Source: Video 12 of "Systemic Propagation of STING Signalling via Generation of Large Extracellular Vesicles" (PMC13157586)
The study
The authors use a Drosophila tumour model, in which clones of cells in the larval eye-antennal disc express oncogenic RasV12 and lack the polarity gene scribble (RasV12, scrib-/-). They study large extracellular vesicles and test the roles of STING, JNK and FAK by knocking down genes within the clones.

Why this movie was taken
It belongs to a set filming clone edges of different genotypes so that movement of the edge could be tracked. Here the clone is RasV12, scrib-/- with RNAi against Basket (Bsk), the fly JNK. The eye disc was dissected from a larva 7 days after egg laying and filmed live ex vivo in culture medium by confocal microscopy. GFP (green) marks the clone cells; unlabelled areas are dark. Single panel, z-projection, 31 frames over 30 min (about 1 min apart; printed clock is hours:minutes). Scale bar 10 µm.

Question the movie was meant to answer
How does the edge of a tumour clone behave over 30 min when Bsk is knocked down in its cells?

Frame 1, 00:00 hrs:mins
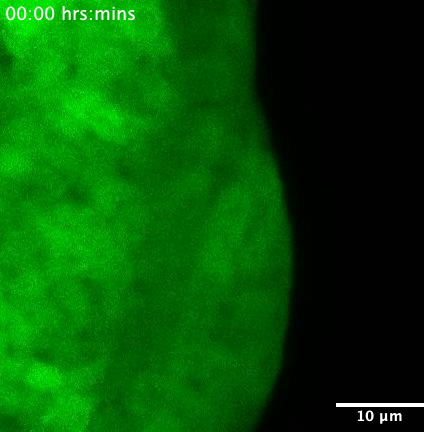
The tissue is a tumour clone in the larval eye-antennal disc, normally a one-layered epithelium whose cells keep apical-basal polarity partly through Scribble. Here the clone cells lack Scribble and carry constantly active Ras. In other work on this model, polarity loss activates JNK (Bsk), which on its own kills scrib mutant cells; with active Ras it instead drives overgrowth and invasion, partly through matrix metalloproteinase 1 and altered adhesion and actin (PMC2760524, PMC4610234). These cells also express RNAi against Bsk, so the movie asks whether a tumour edge with its JNK reduced still pushes out, retracts, blebs or sheds large vesicles.

At the start the clone is a continuous, closely packed mass, with GFP filling its cells and no obvious gaps opening between them. Its border runs straight and then bulges outward in one smooth arc, without blebs, filopodia or detached GFP-positive bodies, as expected if tension or cohesion holds the surface even, though a single time point cannot show whether it is stable. GFP is weaker in a rim that widens from about 9 µm beside the straight border to nearly 20 µm behind the bulge, where faint elongated outlines suggest stretched or obliquely lying cells; the rim may be thinner in this projection or express less GFP. The dark side could be unlabelled neighbouring tissue or culture medium, since neither carries GFP.

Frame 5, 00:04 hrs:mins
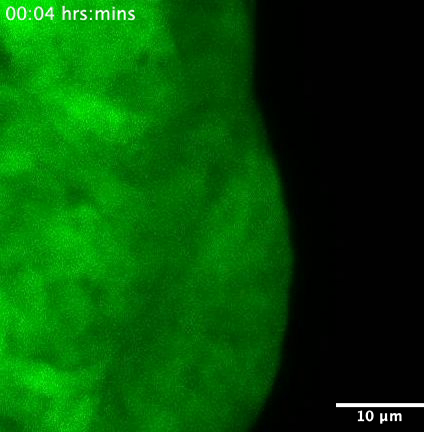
The clone edge almost holds its position over these four minutes: the crest of the bulge stays within about 0.1 µm and the border on either side lies about 0.2 µm further in, too little to separate from slight tissue drift or a change in focus. No blebs, protrusions or detached GFP-positive bodies appear, so the smooth outline of the first frame persists, at least this long. That fits cells held together by adhesion and cortical tension, and would be expected if losing Bsk dampens the JNK-driven remodelling of actin, but without a JNK-intact clone beside it this movie cannot assign the quietness to the knockdown.

Inside the clone, the cells keep their neighbours. The strongly GFP-positive patch near the rim's inner boundary, already a streak at the start, becomes slightly slimmer, from about 3.3 to 2.8 µm, while its end nearest the rim stays put. Small GFP-poor spots nearby, perhaps vacuoles or gaps between cells, become a little sharper. This could be slow shape change or tissue tilting through the imaged depth.

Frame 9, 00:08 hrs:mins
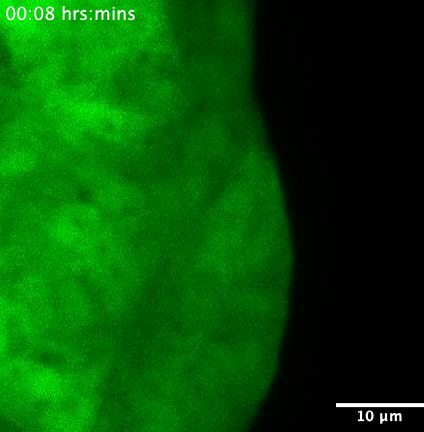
The clone edge stays where it was for another four minutes, with the crest and flanks of the bulge matching to within a fraction of a micrometre. No bleb, protrusion or detached GFP-positive body forms. Blebs typically grow and retract within a minute or two in other cells, so sampling about once a minute could miss a brief one, but sustained advance or retraction of this border is ruled out so far.

The interior is slightly more active than the edge. One GFP-poor spot deepens about a minute into the interval, then narrows to a faint slit, while another beside a strongly GFP-positive cell persists and becomes better defined. The first could be a gap between cells closing or a vacuole leaving the imaged depth; the second's persistence suggests a real structure, perhaps a vacuole, nucleus or gap. The cells otherwise keep their positions, so this looks like local shape change or small focal shifts, not cells exchanging neighbours or migrating toward the border.

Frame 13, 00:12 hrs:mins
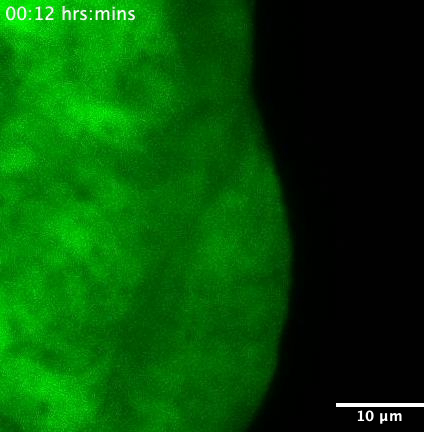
The crest of the clone edge still barely moves, lying within about 0.2 µm of where it began. The shoulder above it and the lowest flank have crept inward by 0.4-0.5 µm since the start, so the outline may be beginning to settle, though each step is no larger than its minute-to-minute waver. It stays free of blebs, protrusions and detached GFP-positive bodies. Cortical tension and cell-cell adhesion probably offset any outward push from the crowded tissue behind the surface. Ras-driven growth would be too slow to show over this time.

Behind the edge, cells keep their neighbours while their GFP patterns shift subtly. A GFP-poor spot noted earlier lasts through the interval, changing mainly in outline, which favours a real vacuole, nucleus or intercellular gap over noise. The strongly GFP-positive patch at the rim's inner boundary shifts toward the rim: its outer end moves by about 0.7 µm and its brightest part by about 1 µm, while a small darker spot within it comes and goes. Slow cell reshaping or cytoplasm moving through the imaged depth could explain this; directed migration toward the border is not evident.

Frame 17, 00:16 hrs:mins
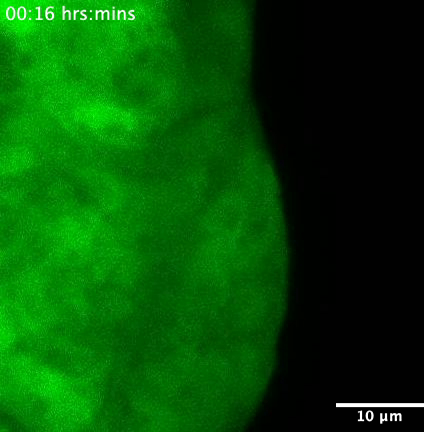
The clone edge now begins to settle inward. The crest moves about 0.3 µm, mostly within two minutes, and the shoulder and lower flank follow by 0.1-0.2 µm, so every part of the bulge lies 0.4-0.7 µm inside its starting line. Because the steps keep the same direction they look like slow inward creep rather than waver, which could be relaxation or weak contraction of the surface cells, or tilt of a curved tissue. No bleb, protrusion or detached GFP-positive body appears, so the surface stays cohesive as it moves.

The weakly labelled rim shows more internal change than before. Two GFP-poor spots lie close together behind the crest by 16 minutes: the inner one emerges after 12 minutes, while the outer one deepens where a faint GFP-poor area already lay. They could be vacuoles or nuclei coming into the imaged depth, or small intercellular gaps. The oblique dark line beside them, perhaps a cell boundary, stays traceable. Deeper in, the strongly GFP-positive patch shifts a further 0.5 µm or so toward the rim, opposite to the edge, so the tissue is not simply sliding sideways. Cells tilting or slowly reshaping would explain this; no cell visibly travels to the border.

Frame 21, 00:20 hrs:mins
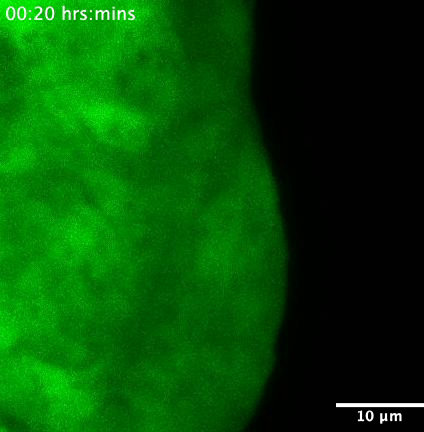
The clone edge keeps settling inward, smoothly and all along the bulge: the crest, flanks and shoulder each move another 0.2-0.4 µm, leaving them about 0.7-0.9 µm inside their starting line, while the straight border above hardly moves. No bleb, protrusion or detached GFP-positive body forms. Bsk-depleted clone cells thus show no outward push here, and the steady rate of about 0.06-0.07 µm per minute is more like slow relaxation, weak contraction or tilt than a protrusion-retraction cycle.

Behind the crest, the inner of the paired GFP-poor spots weakens, while the outer one spreads into a fainter area and persists, which fits a lasting structure, perhaps a vacuole or nucleus, shifting within the imaged depth. The oblique dark line stays traceable throughout and begins to move inward with the edge, favouring a real cell boundary.

Deeper in, the strongly GFP-positive patch creeps about 0.3 µm further toward the rim, with a small darker spot inside it. The GFP-poor area above it resolves into separate spots, possibly vacuoles. Gradual cell reshaping or tilting could explain this; neighbouring landmarks keep their arrangement, so there is no sign of cells migrating.

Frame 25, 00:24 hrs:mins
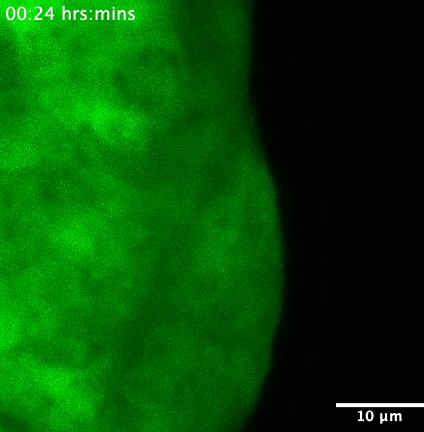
The bulge continues its slow inward settling: the crest and lower flank move about 0.3 µm in steady small steps and the shoulder about 0.2 µm, so the crest now lies about 1 µm inside its starting line. The straight border above the bulge moves least, about 0.15 µm, and the strongly GFP-positive patch behind the rim keeps its place, so a simple sideways slide of the tissue does not explain it. The surface cells may be relaxing or contracting a little, or the curved tissue may be tilting. A notch only about 0.2 µm deep marks the lower flank, perhaps where two surface cells meet. No bleb, protrusion or detached GFP-positive body appears, so the cohesive surface persists.

Inside, the GFP-poor slit seen at 20 minutes fades, partly returns at 23 and fades again, while a rounder GFP-poor spot beside it emerges by 22 minutes and deepens. Structures shifting through the imaged depth fit this better than a gap sealing. The separate spots nearer the rim persist around a rounded GFP-positive area, perhaps vacuoles or gaps bordering one cell.

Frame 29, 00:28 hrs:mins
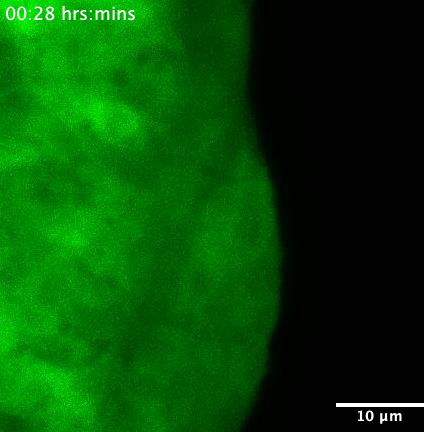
The bulge settles inward by a further 0.25-0.35 µm at the crest and lower flank, in small steps up to 27 minutes, after which the crest holds. The shoulder moves about as far, and the straight border above it about 0.1 µm. The crest is now about 1.3 µm inside its starting line, having moved slowly and smoothly enough for gentle relaxation or weak contraction of the surface cells. The strongly GFP-positive patch behind the rim keeps its outer end in place and most deeper landmarks hardly shift sideways, so drift of the whole tissue does not account for the movement, although a tilt could move the surface more than the interior. No bleb, protrusion or detached GFP-positive body forms.

Deeper in the clone, GFP-poor arcs come to outline a GFP-positive core roughly 5 µm across, clearest at 26 minutes and broken into two darker spots by 28. This may be one cell bordered by narrow gaps or vacuoles, or a GFP-filled nucleus, passing through the imaged depth; nothing distinguishes these. The oblique line behind the crest remains traceable and lies further inward with the edge, supporting a lasting cell boundary. Cells keep their neighbours.

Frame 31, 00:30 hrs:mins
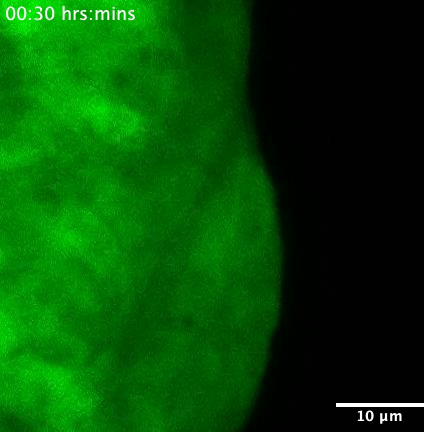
The crest and lower flank stop settling: over the last two minutes they hold, easing back outward by about 0.1 µm, while the shoulder slips in by a similar amount. The slow inward creep of the bulge thus pauses rather than speeding into active withdrawal, which fits relaxation, weak contraction or tilt that has largely run its course. No bleb, protrusion or detached GFP-positive body appears.

Behind the surface, a GFP-poor spot about 1 µm wide darkens in the rim near the lower flank, clear by 29 minutes and sharpest at 30, perhaps a vacuole or narrow gap entering the imaged depth. The oblique line behind the crest is clearer again, consistent with a lasting boundary between cells, and the strongly GFP-positive patch keeps its place.

Over 30 minutes this Bsk-depleted edge moved inward by about 1.2 µm at the crest, up to 1.6 µm at the lowest flank and 0.7 µm along the straight border, and stayed smooth. In the companion movie of a RasV12, scrib-/- edge with JNK intact, the border is ragged, with small projections and a thin strand that changes shape. The contrast is compatible with JNK being needed for edge activity, but it rests on one field of each, and events between frames could be missed.

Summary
The clone is a cohesive mass of Ras-activated, Scribble-deficient cells whose JNK (Bsk) is targeted by RNAi. In other work on this model, JNK drives invasion through matrix metalloproteinase 1 and changes in actin and adhesion, and blocking it makes the tumours non-invasive (PMC2760524, PMC4610234). Here the surface cells kept one smooth bulge throughout, with no bleb, protrusion or detached GFP-positive body. Adhesion and cortical tension probably maintain this shape, but neither was measured.

The crest barely moved from 0 to 8 minutes, then settled slowly inward, by about 0.5 µm at 16 minutes, 1 µm at 24 and 1.3 µm at 28, and stopped by 30. From first to last frame the crest moved about 1.2 µm, the shoulder 1.4 µm, the lowest flank 1.6 µm and the straight border above the bulge 0.7 µm.

Behind the edge, GFP-poor spots came and went, and one strongly GFP-positive patch shifted toward the rim by about 1.5 µm between 8 and 20 minutes, then held. Landmarks broadly kept their arrangement, with no evident migration.

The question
The movie answers the descriptive question clearly for this one edge: over 30 minutes it remained smooth, with no outward push and a slow inward shift of about 0.05 µm per minute on average at the crest. The frames at 0 and 8 minutes show the stable start; those at 16, 24 and 30 show the settling. Whole-tissue drift is unlikely, because deeper landmarks did not move inward with the edge; relaxation, weak contraction and tilt remain possible.

It answers only partly what Bsk knockdown does. The companion movie of a JNK-intact RasV12, scrib-/- edge shows a ragged border with small projections and a thin, remodelling strand; deviations from its smoothed outline average about 0.3 µm, against 0.04 µm here. That fits a need for JNK in edge protrusion. The JNK-intact edge also shifted inward by about 1 µm, together with its interior, so net movement alone does not separate the two. There is one field of each and no measure of knockdown. Events shorter than a minute, or outside the imaged depth, could be missed.

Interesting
1. The rim and deeper clone move differently. By 30 minutes the oblique line in the rim lies nearly 1 µm inward, as does the edge, while the strongly GFP-positive patch has shifted outward. The rim may be compressing or sliding over deeper cells, though tilt could mimic this. Confidence: moderate for the shift, low for the cause. Test: volumetric tracking with a membrane marker and fixed fiducials.

2. GFP-poor arcs and spots border rounded GFP-positive cores about 5 µm across in two places: one beside the strongly GFP-positive patch, and one deeper that is clearest at 26 minutes. They could be vacuoles, gaps around one cell, perhaps dying or engulfed, or cytoplasm around a GFP-filled nucleus. Confidence: low. Test: nuclear, membrane, lysosomal and caspase reporters with extracellular dye.

3. The rim stays weakly labelled, with elongated outlines, throughout, and is widest behind the bulge (nearly 20 µm, against about 9 µm beside the straight border). It could be a flattened surface layer, a distinct cell state, or simply thinner tissue. Confidence: high for the pattern, low for the cause. Test: optical sections with nuclear, junctional and Scribble staining, and a second ubiquitous reporter to normalise GFP.

